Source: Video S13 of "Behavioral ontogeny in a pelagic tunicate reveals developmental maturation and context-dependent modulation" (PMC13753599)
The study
The authors film larvae, juveniles and adults of the tunicate Oikopleura dioica, track body points with DeepLabCut, and use unsupervised methods, including a hidden Markov model (HMM) of body posture, to divide behaviour into states. Adults are filmed inside their house, a secreted filter-feeding structure around the trunk, and after being forced out of it.

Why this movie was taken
It is an example of one HMM state, called S9, in an adult out of its house. Wild-derived, day 5 animal, sex not determined; no fluorescent marker. Single view of a circular agarose arena (10 mm wide, 3 mm deep) in seawater, infrared light (850 nm), monochrome camera. Cyanobacteria (Synechococcus) were added to mark the houses. Recorded at 30 frames per second; playback speed is not stated and no clock is printed. The paper gives 11.56 µm per pixel for tracking; whether this holds for this file is unsure.

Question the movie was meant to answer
What do the body posture, tail movement and path of an adult outside its house look like during state S9?

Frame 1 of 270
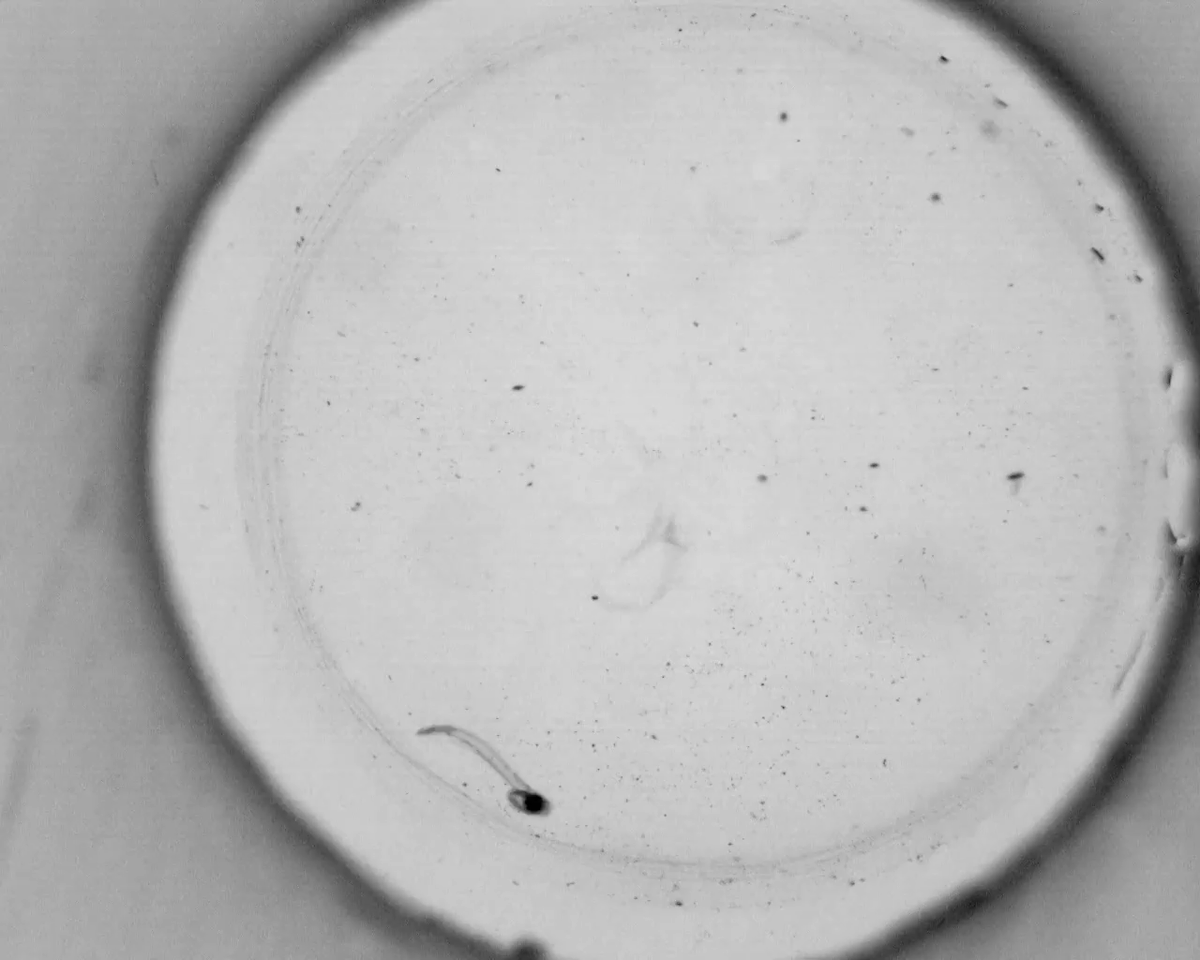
The subject is an adult *Oikopleura dioica* without its house, a chordate that keeps its tail for life. A compact trunk carries the pharynx, gut, gonad and the oikoplastic epithelium that secretes houses. The tail is a flexible notochord flanked by two bands of large muscle cells, driven by motor neurons along a nerve cord under control of the brain and caudal ganglion. From other work, alternating contraction of the two bands bends the tail. Inside a house this pumps water through the food filters; outside, the same motor system propels the animal until it can inflate a new house. The experiment asks how that freed motor system behaves in the posture state S9.

Here the animal lies near the arena edge with its tail extended away from the trunk in a shallow S-shaped curve, the tip bending opposite to the base. The tail is therefore neither folded against the trunk nor tightly coiled. The very opaque trunk mass is probably gut contents, perhaps with gonad. No house envelops it; a faint outline near the arena centre may be a discarded house, though it could be debris. One frame cannot separate a swimming wave from a held bend, so beating and path remain open.

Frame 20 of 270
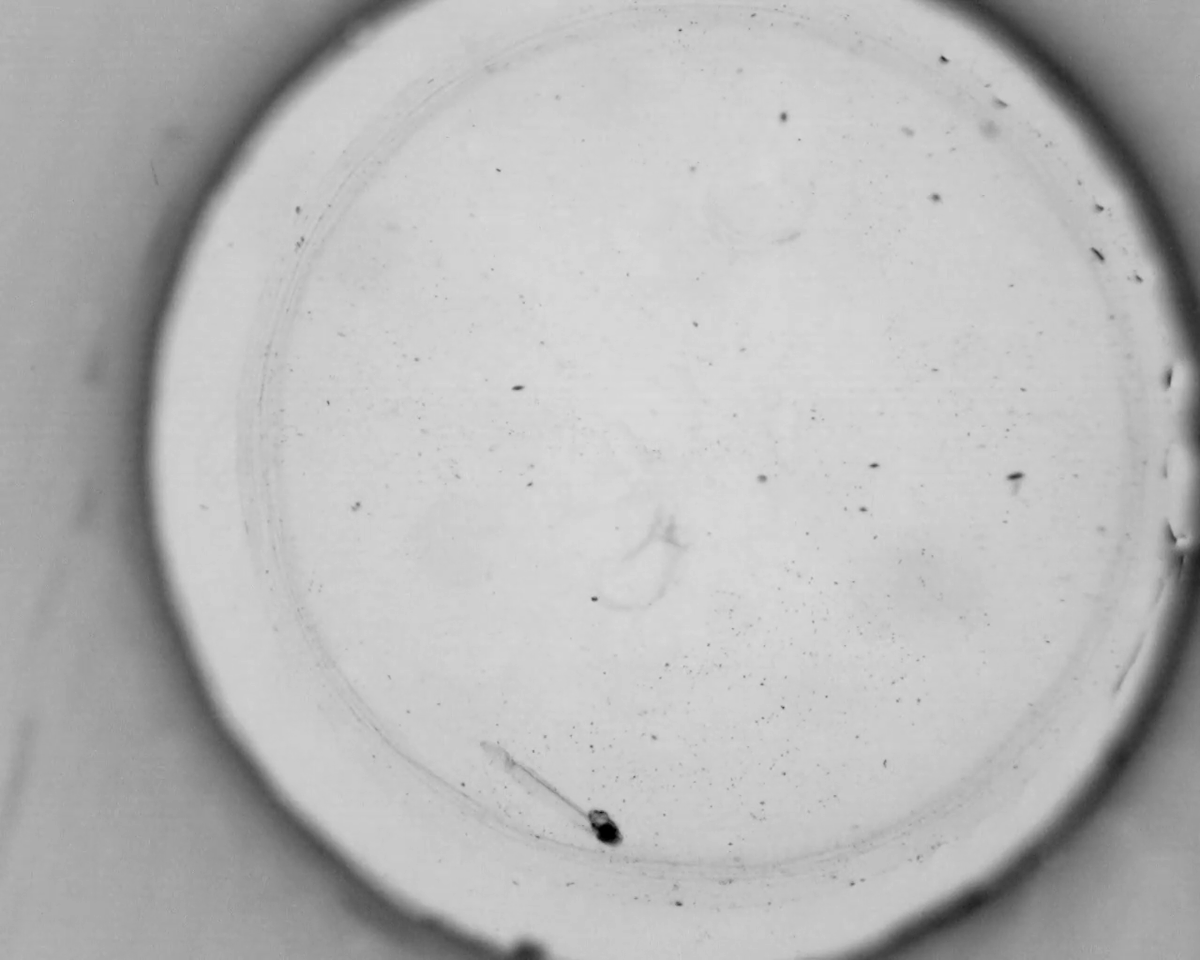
The tail muscles drive one bout of swimming, already under way when the clip starts, and then switch off abruptly. In the first five frames the tail's bend reverses from an arch toward the arena centre to a bow toward the edge and back, which fits the muscle bands on opposite sides shortening in turn. The trunk leads along the arena edge and covers about 0.6 of a tail length. It still advances at about one tail length per second (if playback is real time) until frame 16, then stands still from frame 17. At this small size water drag stops the animal almost at once, so the sudden halt dates the end of muscle output to within a frame or so.

The animal also rolls about its long axis as it swims. The tail blade goes from thin and dense to broad and very pale by frames 8 to 12, and the trunk's clear part passes from the edge side to the centre side, as expected from about half a body turn. Progress continues while the blade is face-on, so the muscles were probably beating toward and away from the camera. Once at rest the tail keeps an extended, nearly straight shape, its stiff notochord probably straightening it once the bands relax; the pale, broad tip shows the blade is still partly face-on.

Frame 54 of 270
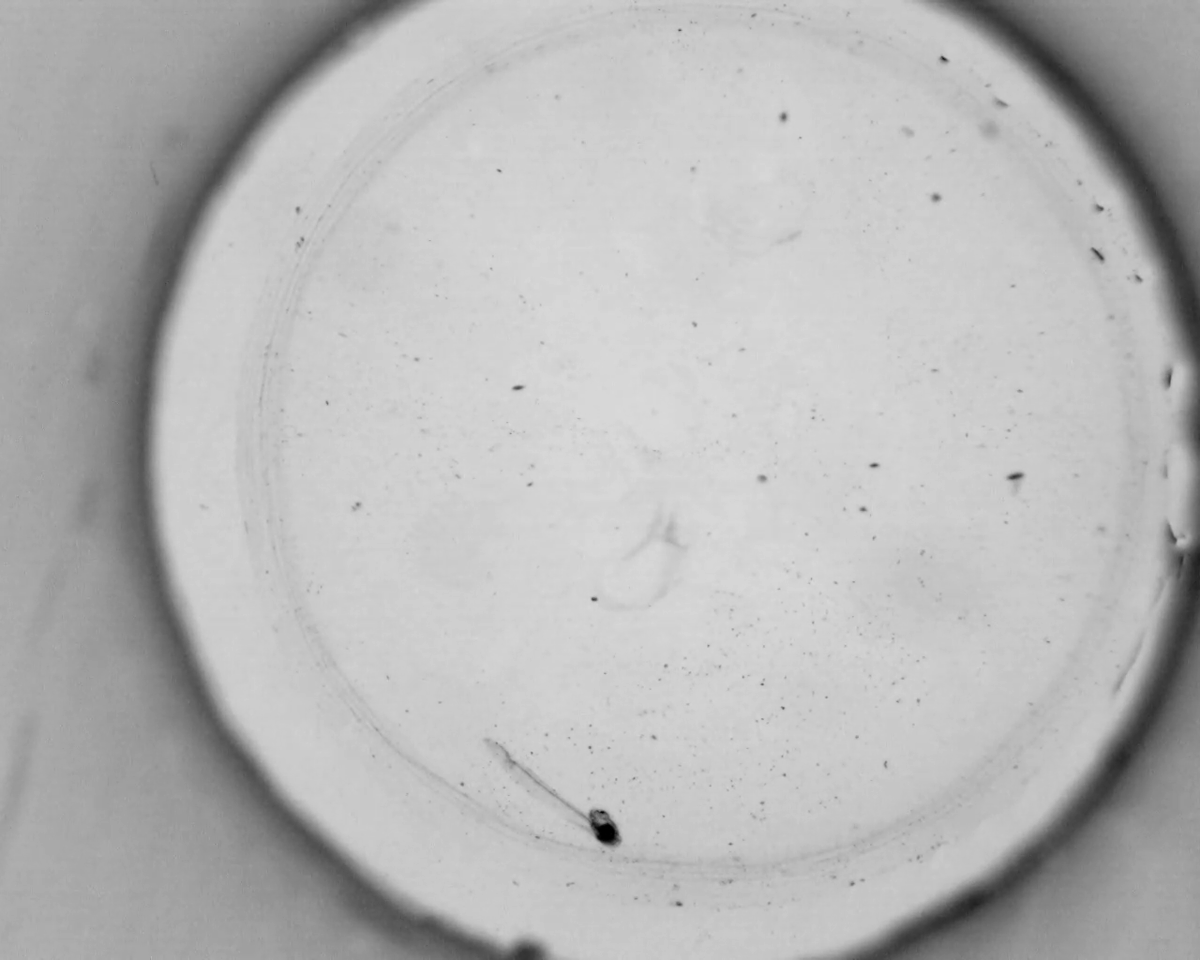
The animal stays at rest: its swimming motor output has remained off, or too weak to move it, since the first bout ended. Trunk and tail hold almost the same place beside the arena edge for all 34 frames (about 1.1 s if playback is real time), with no bending wave along the tail. This strengthens the reading of a true pause, because even beats missed between sampled moments should have left some net displacement.

Two slow changes occur. The pale, broad blade at the tail tip gradually looks narrower, and the tail starts to bow very slightly, concave toward the arena centre, reaching about 4% of its length. Both are far slower than a muscle twitch, so they fit a passive roll or settling of the flat fin, though weak tone in one muscle band is not excluded. The otherwise straight shape probably reflects notochord stiffness with both bands relaxed. In other work, *Oikopleura* swims in discrete bursts separated by rest, so such a pause is normal motor patterning and need not mean injury.

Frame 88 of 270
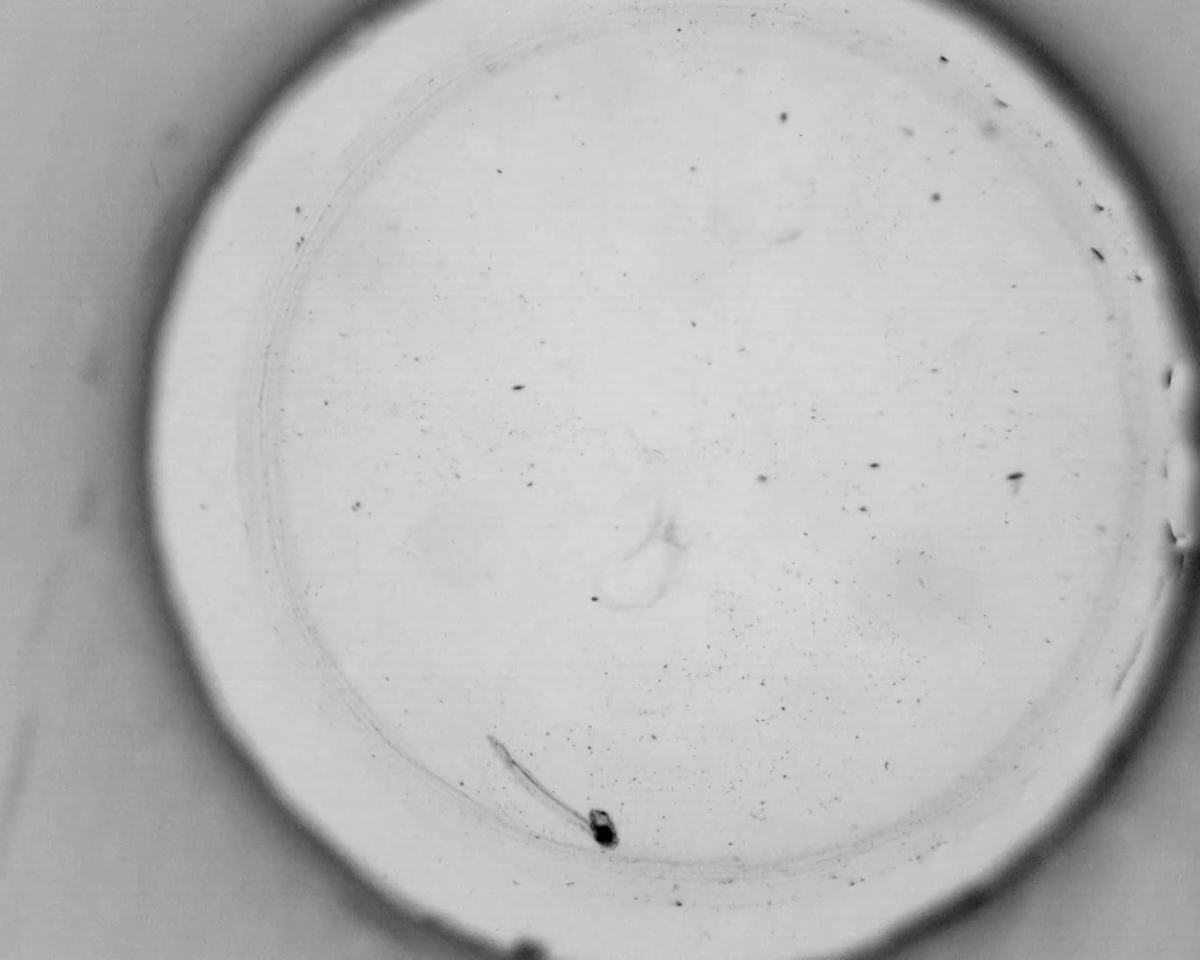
The animal is still resting without propulsion, and its tail goes on bowing slowly and smoothly into a shallow arc, concave toward the arena centre. The bend deepens gradually over 34 frames (about 1.1 s if playback is real time), to about 6% of tail length, and never reverses. The trunk turns only slightly with it and stays at the same place beside the arena edge. A swimming stroke would need the opposing muscle bands to take turns and would push the body along, so this is not a beat.

Weak, sustained shortening of one muscle band could produce the arc. Passive settling is just as plausible: the tail blade flexes across its flat faces, so a slow roll toward edge-on would bring an existing bend into view. The tail becoming narrower and denser favours some roll. The earlier idea that the notochord simply springs the resting tail straight now looks incomplete, since a quiet tail can also rest curved.

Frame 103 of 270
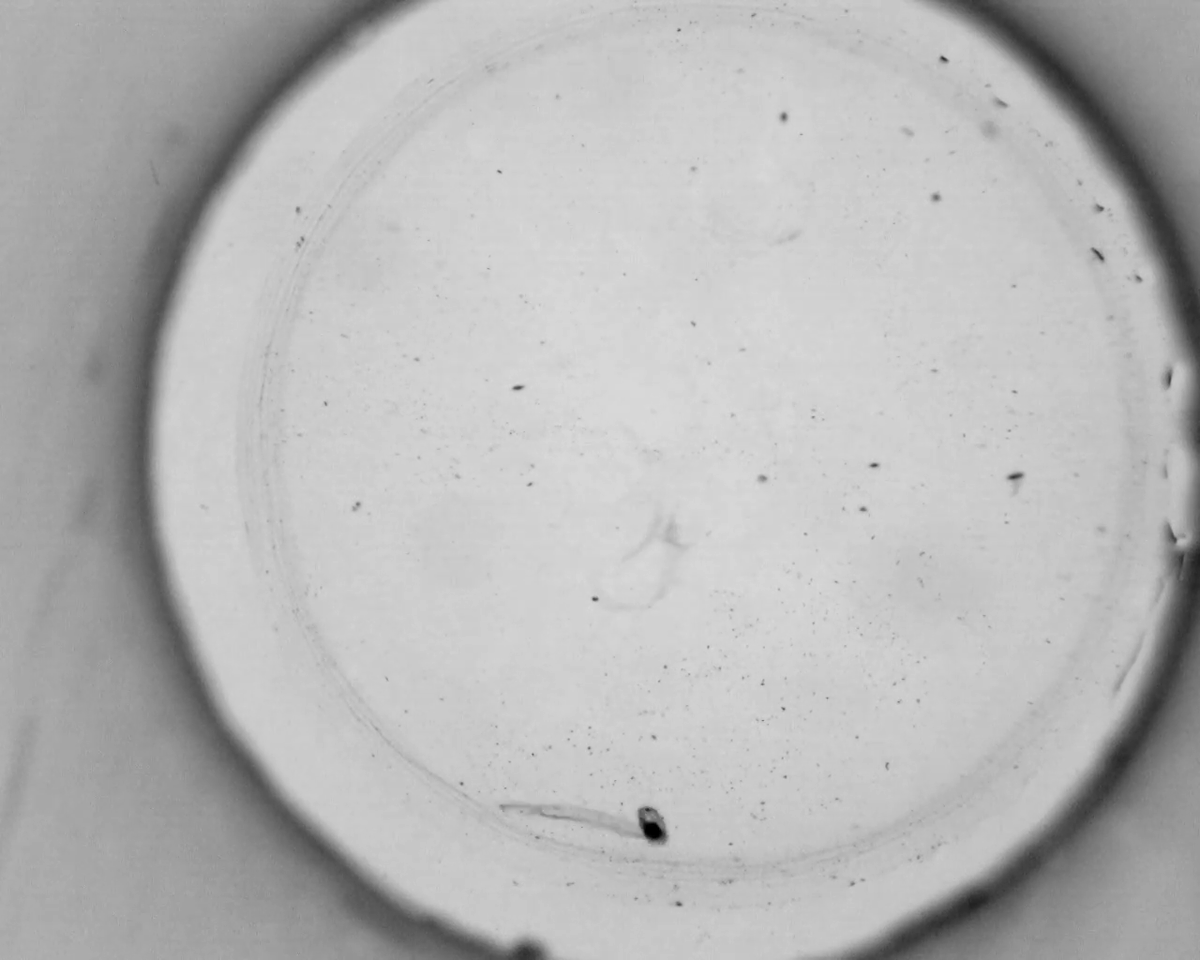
The motor system switches back on, ending a pause of about 80 frames (roughly 2.7 s if playback is real time) with a second swimming bout. The tail holds its resting arc through frame 96. Within a single frame, at 97, that same bend deepens about threefold into an L bowed toward the arena edge. Such speed needs muscle, probably a burst of motor neuron firing to the band on the tail's concave side.

The opposing band then answers: the tail base curves the other way at frame 98, making an S, and by 99 the whole tail arches toward the arena centre. Deep edgeward bows return at 100 and 102, with a shallower shape between, and the trunk rocks with each stroke. Reversals from frame to frame mean the beat is too fast for this frame rate to show its true order or wave direction.

By frame 103 the tail is nearly straight, broader and paler, so the blade is starting to roll toward its flat face. The trunk advances about a third of a tail length along the arena edge, tail trailing. Rest followed by abrupt restart supports intermittent bouts over injury; what triggered it is not visible.

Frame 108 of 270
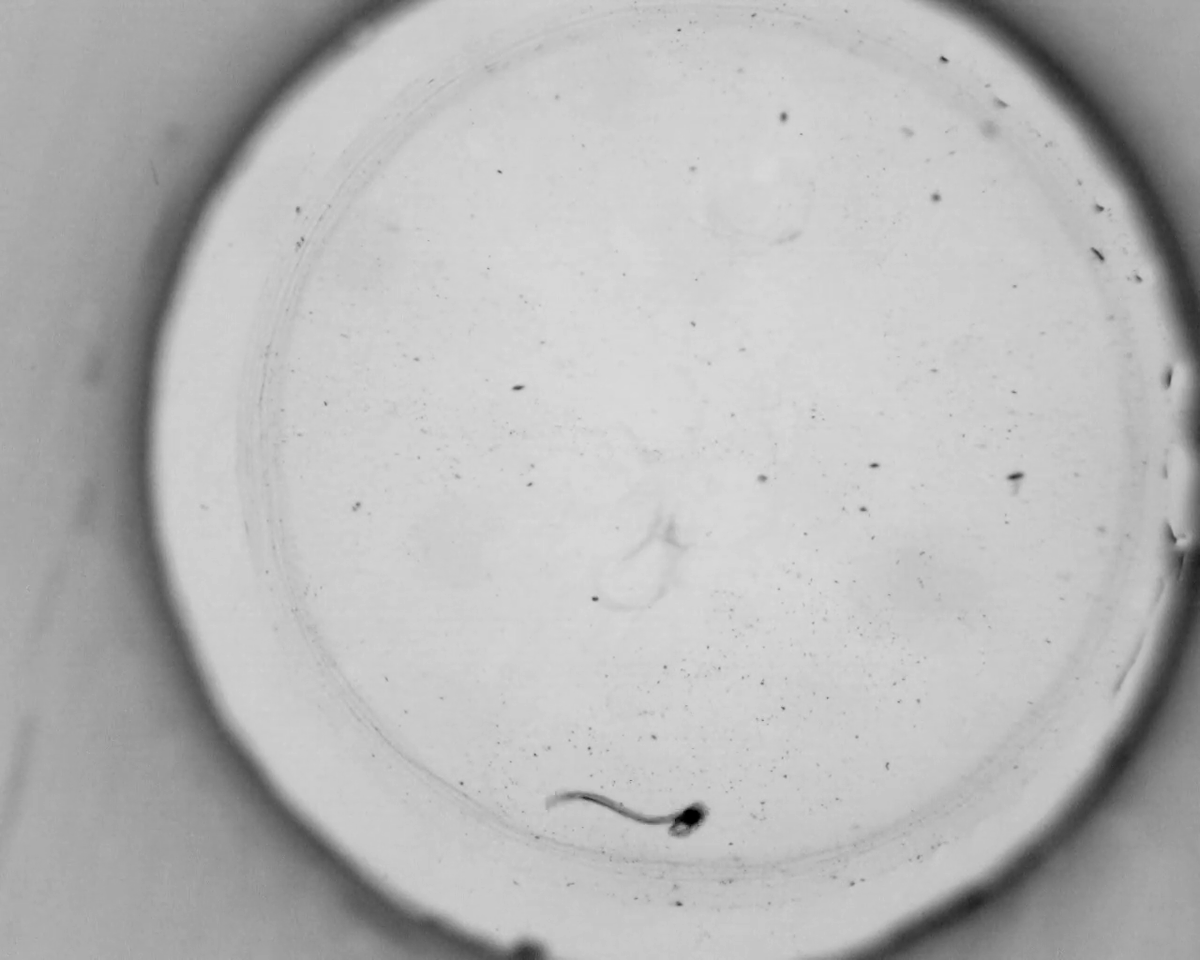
The animal keeps swimming and rolls about its long axis as it goes, so its undulation first drops out of view and then returns. The tail blade turns broad and pale at frames 104 to 106, then by frame 108 is thin, dense and S-shaped, with opposite bends near its base and tip. Over the same five frames (about 0.17 s if playback is real time) the opaque end of the trunk swings from the edge side to the side facing the arena centre. Trunk and tail changing together fits a roll of roughly half a turn better than twisting of the tail alone, although the trunk may also pivot in the plane of view.

The trunk advances about a quarter of a tail length along the edge, so the muscle bands are probably still producing thrust. Uneven or twisted tail strokes could drive the roll. The straightening I reported at frame 103 may partly be this roll, because a face-on blade bends toward or away from the camera.

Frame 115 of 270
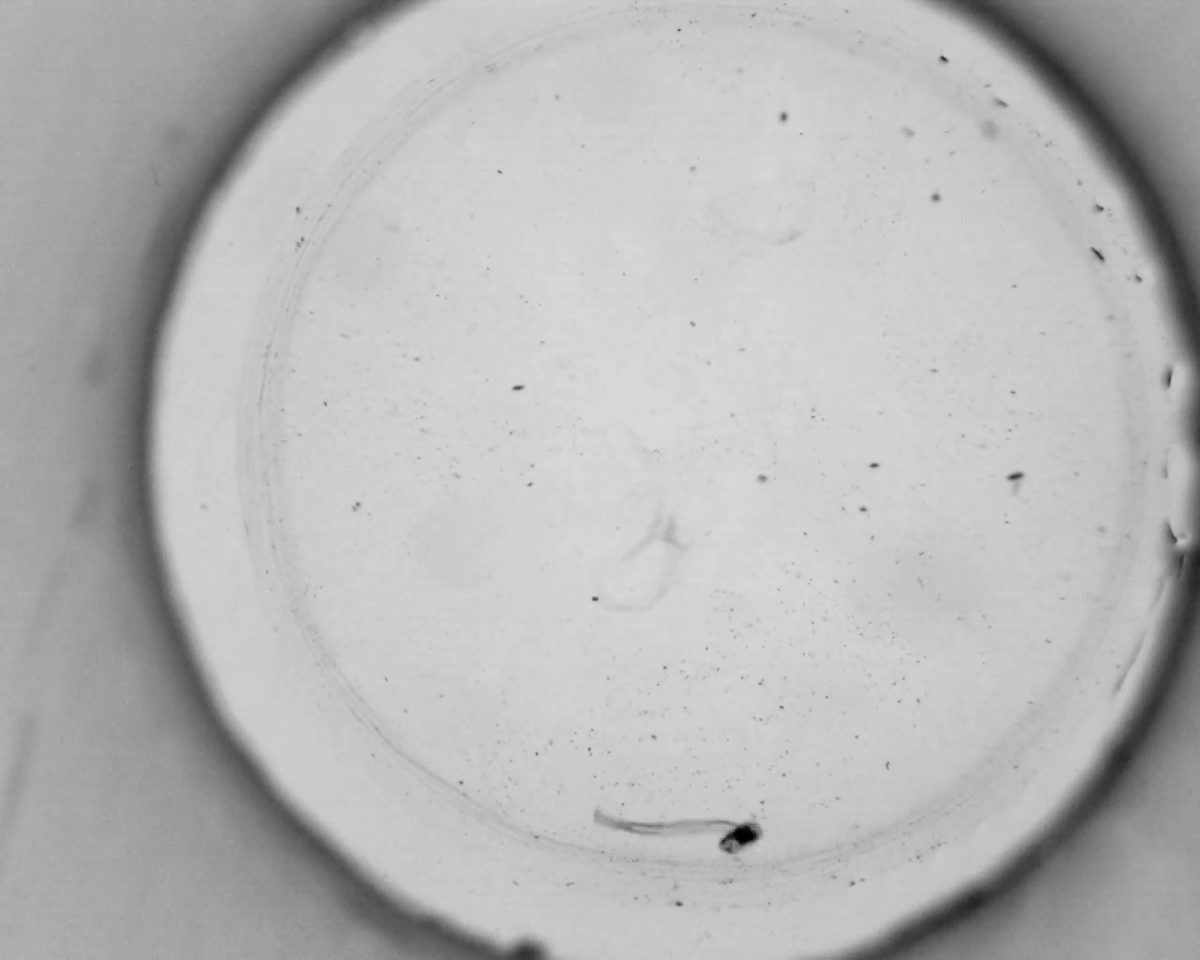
The tail muscles are now beating rhythmically in the plane of view, driving the animal trunk-first along the arena edge by about 0.4 of a tail length in seven frames (about 0.23 s if playback is real time). The tail passes from an S to an arch toward the arena centre, nearly straightens, bows the opposite way, and roughly repeats the S and arch at frames 113 and 114. The trunk rocks as the tail swings, probably recoiling from each stroke. This fits the two muscle bands contracting in turn.

Sampled bends seem to shift from the tail toward the trunk about once every five frames, yet such a wave should push the animal backward. In house-bound *O. dioica* the wave starts at the trunk junction and runs to the tip (PMC10688231). The real wave here therefore probably also runs tipward, beating too fast for this frame rate; about 24 Hz would give this backward-looking cycle, although other rates cannot be excluded.

The tail still varies between thin and somewhat broader, so its blade keeps twisting. The opaque trunk end stays centre-side through all these strokes, so its earlier switch of side outlasts stroke recoil and is better explained by a body roll.

